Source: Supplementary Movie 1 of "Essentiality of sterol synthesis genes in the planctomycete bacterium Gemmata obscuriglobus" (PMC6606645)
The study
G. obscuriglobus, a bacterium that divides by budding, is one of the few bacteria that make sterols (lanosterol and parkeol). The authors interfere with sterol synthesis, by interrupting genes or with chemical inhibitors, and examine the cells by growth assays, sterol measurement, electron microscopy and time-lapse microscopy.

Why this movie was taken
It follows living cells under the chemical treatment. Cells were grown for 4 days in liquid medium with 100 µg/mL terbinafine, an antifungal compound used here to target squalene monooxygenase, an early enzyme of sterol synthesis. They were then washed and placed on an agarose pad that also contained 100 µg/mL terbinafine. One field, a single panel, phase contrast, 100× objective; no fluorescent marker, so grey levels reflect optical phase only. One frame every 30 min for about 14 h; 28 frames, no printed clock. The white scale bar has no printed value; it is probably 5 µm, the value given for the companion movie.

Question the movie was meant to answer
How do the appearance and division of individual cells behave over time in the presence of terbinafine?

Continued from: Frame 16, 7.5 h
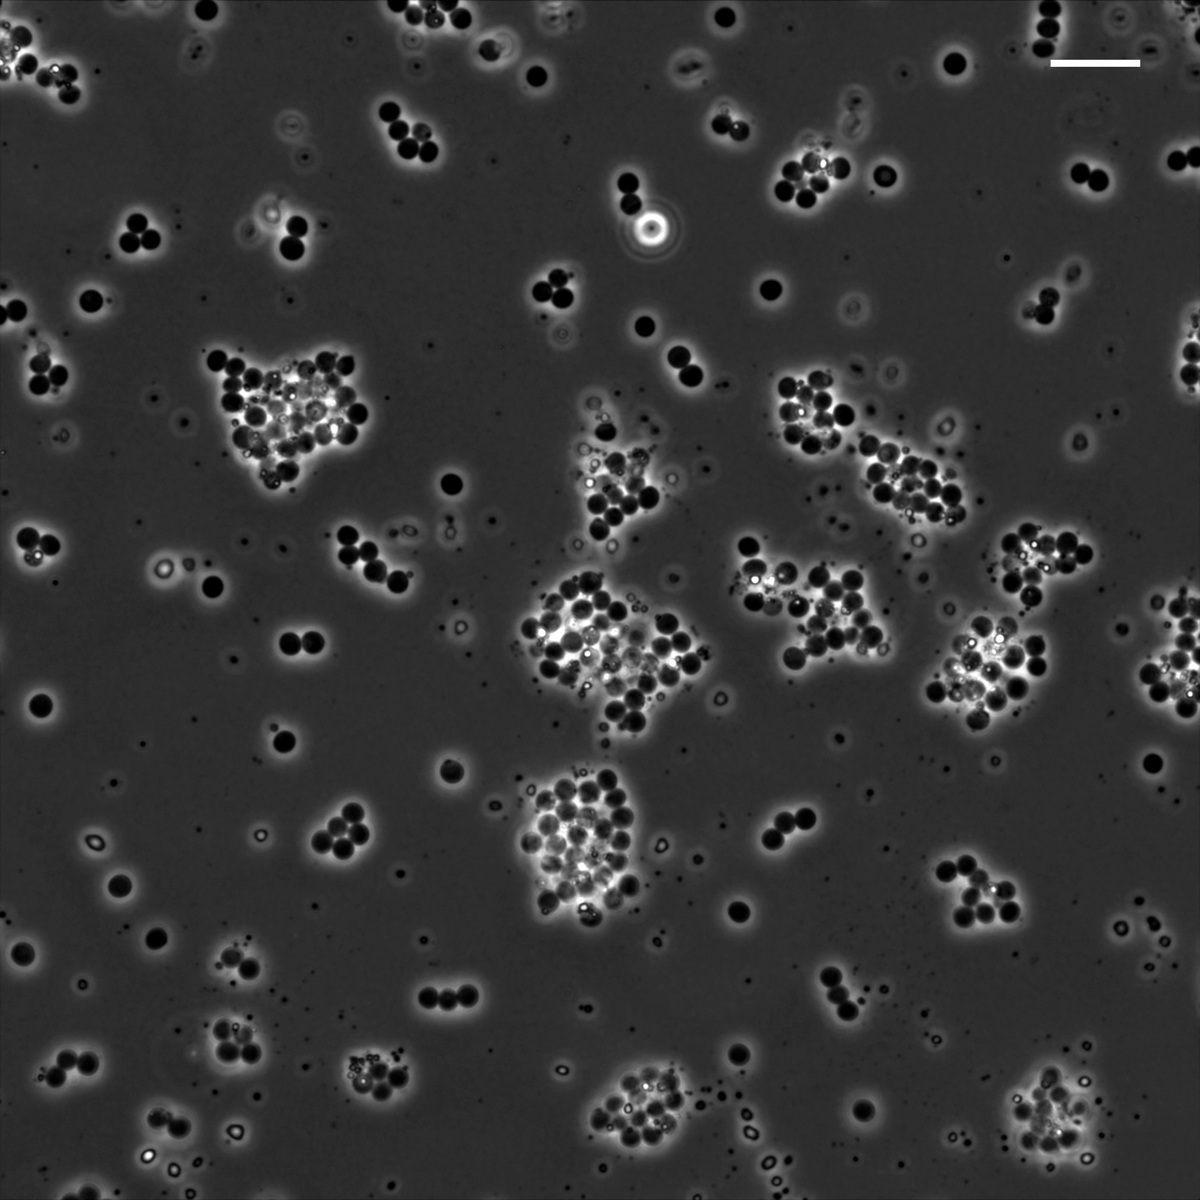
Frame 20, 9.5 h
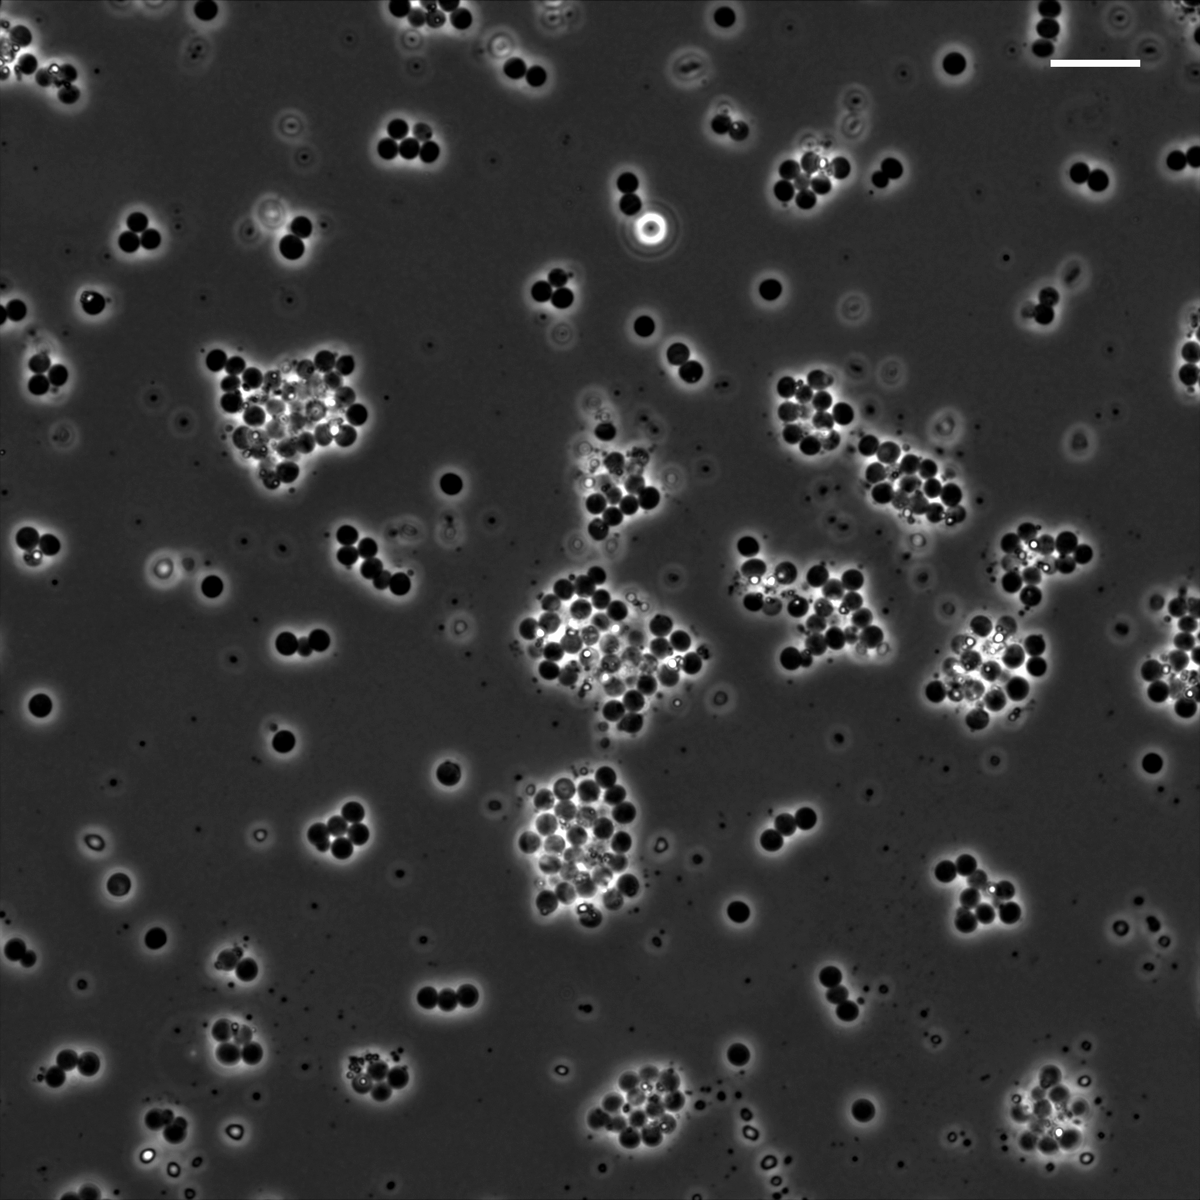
Several cells are budding, so these cells have not uniformly lost the ability to divide in terbinafine. In the isolated cell beside the upper-right cluster, the grey centre shifts to the rim at 8.5 h and by 9 h stands beside an evenly dark mother as a smaller dark body. This is best explained by a bud that grew along the optical axis and then tipped into view, and it reaches about three quarters of the mother's diameter by 9.5 h. Daughters also emerge between 8.5 and 9.5 h on the left-edge single cell, inside the central-left pair as its cells move apart, in the neighbouring five-cell chain, on one cell of the five-cell clump above the lower left, and on the lower edge of the irregular central cluster. Attachment of small free cells is possible but unlikely at so many sites. None has separated.

Other cells fill with refractile material instead. The dense upper-left single cell shows dim spots at 8 h that become a bright body by 9 h. The dark traveller on the small triangular cluster turns pale inside, and a lower-left single cell gains an uneven pale centre, either an inclusion or another hidden bud. Long-mottled cells do not recover.

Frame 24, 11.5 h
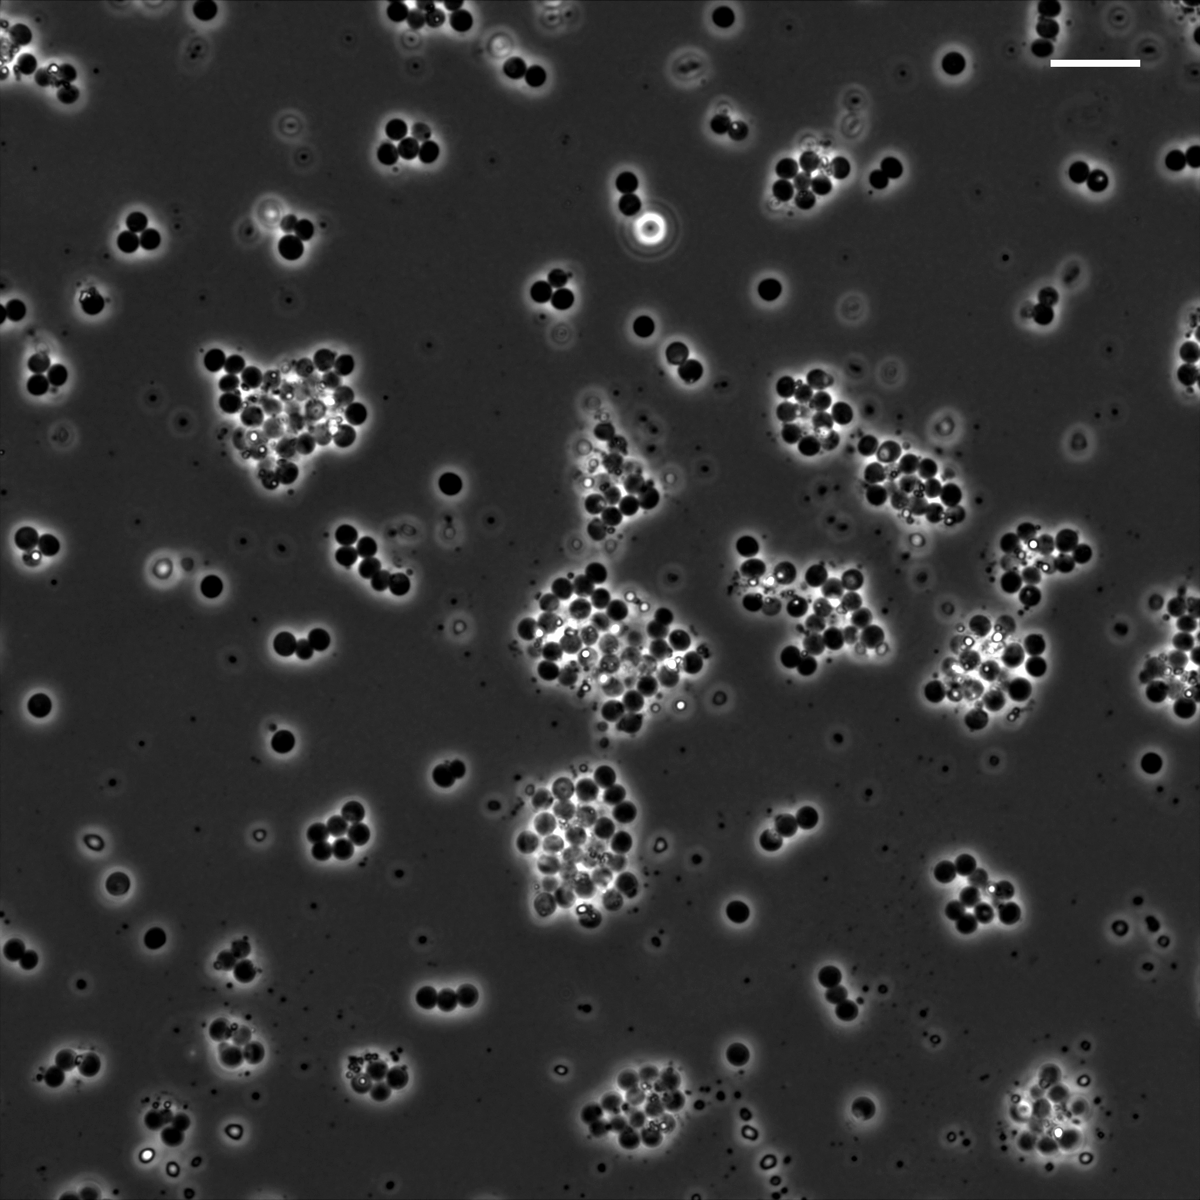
Budding is progressing: daughters enlarge while staying beside the same mother, which supports growth better than chance attachment. The bud beside the upper-right cluster widens from about 76% to 86% of its mother's diameter in two hours, and those at the left edge, inside the central-left trio and at the lower edge of the irregular central cluster also gain size. The isolated central cell first shows a small projection, then a distinct bud about 70% as wide as its mother, though turning may have helped expose it. A third body emerges from behind the smaller member of the unequal upper-left pair. No separation is clear, so terbinafine has not stopped bud growth in every cell, but these frames cannot show whether it is slowed.

Inclusions arise in other cells meanwhile, sometimes quickly. The larger cell of a right-hand pair gains a bright body between 9.5 and 10.5 h, the end cell of the short central chain turns patchy, and an isolated lower-right cell develops a pale spot at its margin. The upper-left cell with a bright spot now sheds small bodies from that side, while its main body stays round and dense. A bright droplet-like body appears beside the large central cluster by 10 h and persists; it may be lipid, but squalene cannot be identified here.

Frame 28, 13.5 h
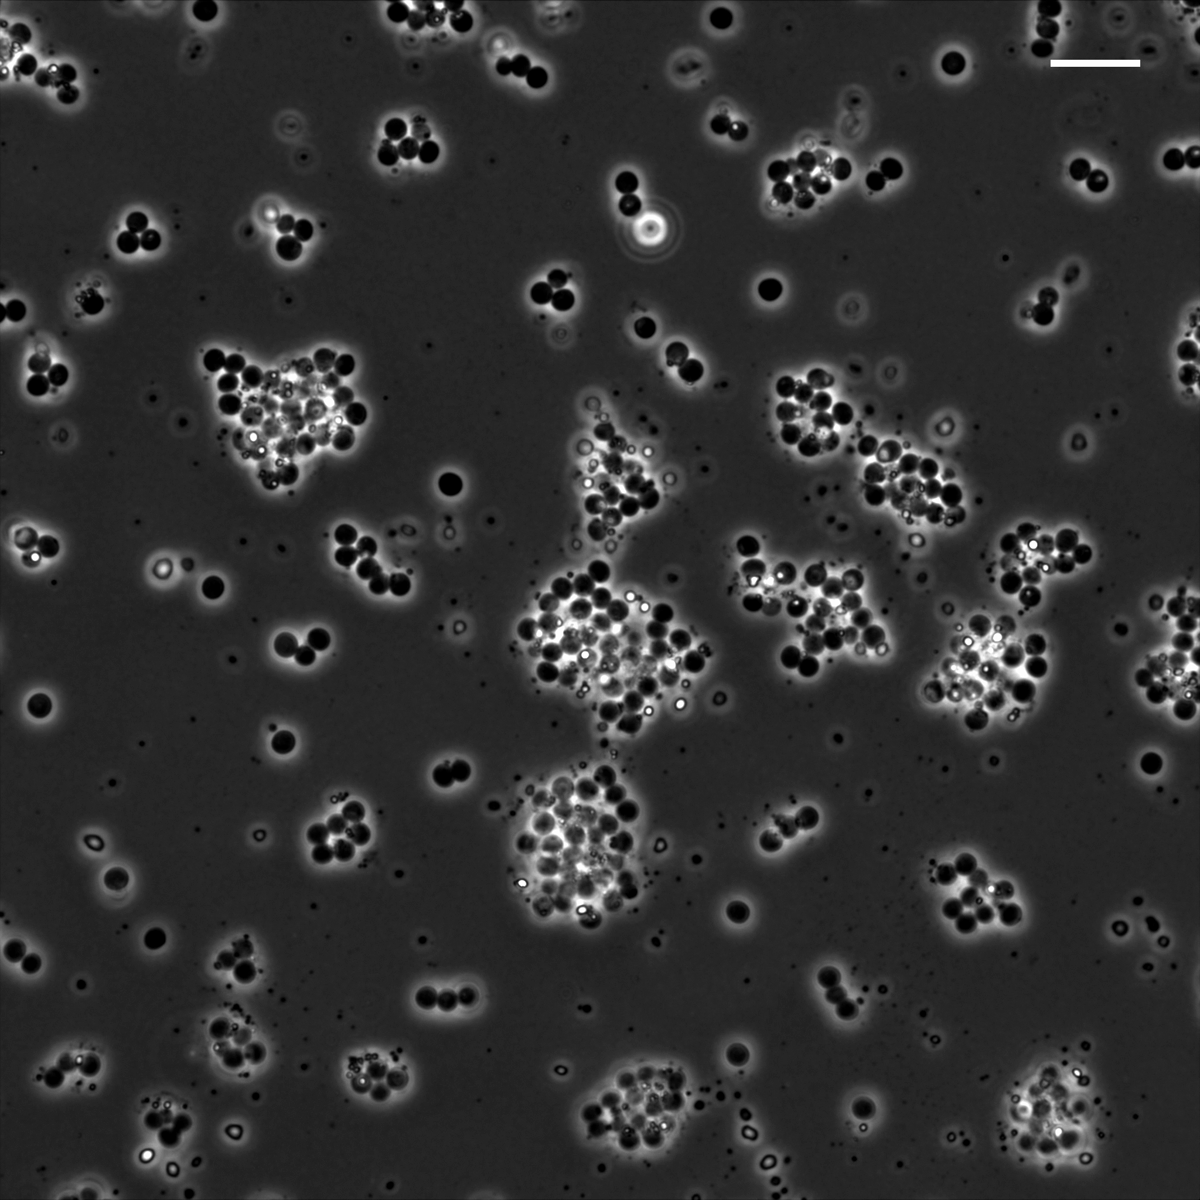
Budding continues in some cells while inclusions and shed material spread to others. The bud on the central mother above the large lower cluster now nearly matches its mother in width, as the one beside the upper-right cluster almost does. At the left edge a narrow bright gap opens between mother and bud at 13.5 h, perhaps the start of separation, but the two remain side by side. At the top, a pair becomes a row of three at 13 h: one cell had carried a pale disc that vanishes as a small body appears beside it, as expected of a hidden bud tipping into view. The mothers whose buds I follow best hold no clear bright inclusion. The tiny body on one isolated cell has not grown, so it may be a granule.

Other cells release material and survive as dense bodies. The lower-right single cell loses its pale spot by 13 h, just as a bright, ringed droplet appears outside it, so the inclusion was probably expelled. The upper-left cell gains more particles at its side while its main body remains round. Granules also multiply beside the six-cell group, and a few appear by a previously clean single cell. In two trios, one cell gains a pale or bright interior. Blebbing or expulsion fits this local accumulation better than drifting debris; without untreated cells the cause stays open.

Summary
*Gemmata* reproduces when a mother grows a daughter from one site on its surface. Its envelope must hold the cytoplasm in as this happens, and terbinafine should deplete the sterol in its membranes. At 0 h most cells are dense and round, and a few are already abnormal. From 0.5 to 2 h small refractile bodies form in or against individual cells, often a dark dot that turns bright, and they grow for hours within stable outlines. By 13.5 h many clusters, several pairs and some trios contain them. Other cells turn pale and mottled, most clearly in the small triangular cluster near the lower edge. Dense cells meanwhile swap partners without multiplying. Buds become recognisable between 8.5 and 9.5 h at several sites, including the left-edge and upper-right single cells and the central-left pair, then enlarge. Late on, some inclusion-bearing cells shed material: the upper-left cell loses small bodies from 10 h and a lower-right cell probably expels a droplet at 13 h, yet both keep dense, round bodies. At the end intact, budding and inclusion-bearing cells coexist.

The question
The movie answers largely in kind, not in rate. In terbinafine, cells follow different fates: some accumulate phase-bright inclusions, some deteriorate, some keep a normal look for 13.5 h, and some bud. The best-followed mothers with enlarging buds hold no clear bright inclusion, and no bud is seen growing on the best-followed inclusion-bearing cells, which suggests that inclusions and stalled division go together. The upper-right daughter grows from about 70% to 90% of its mother's diameter between 9 and 13.5 h; published budding takes about 12 h (PMC2656463). In the companion movie, where cells received lanosterol as well as terbinafine, one group grows from four cells to about nine, bright inclusions are rare and free granules are fewer. This supports sterol shortage as a cause, although some single cells there also never bud and it is not an untreated control. Complete separation is not clear, and crowding and focus prevent reliable counts.

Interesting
Inclusions form inside cells that stay dense: in one pair beside the upper-right cluster, a dark dot at 0.5 h becomes a bright body by 2 h and brightens until 13.5 h. Their growth is fairly sure; lipid or squalene is a guess, and drug coming out of solution could add to the free granules. Lipid dyes and Raman microscopy, with and without the drug, would test it.

Recognisable buds cluster around 8.5 to 9.5 h. This could be a lag after transfer to the pad, slow growth in the drug, or buds hidden beneath mothers until they tip. Tipping is well supported, since pale discs inside the upper-right cell and a top cell are replaced by bodies at the rim; the delay is less sure. Three-dimensional imaging of treated and untreated cells would separate these.

Dense cells leave and rejoin groups while neighbours stay put: one leaves a lower-left group of four at 5 h, and the group has four again at 7 h. This suggests reversible adhesion with swimming or diffusion. Partner exchange is likely, its mechanism uncertain. Imaging every few seconds, with non-motile mutants, would distinguish them.

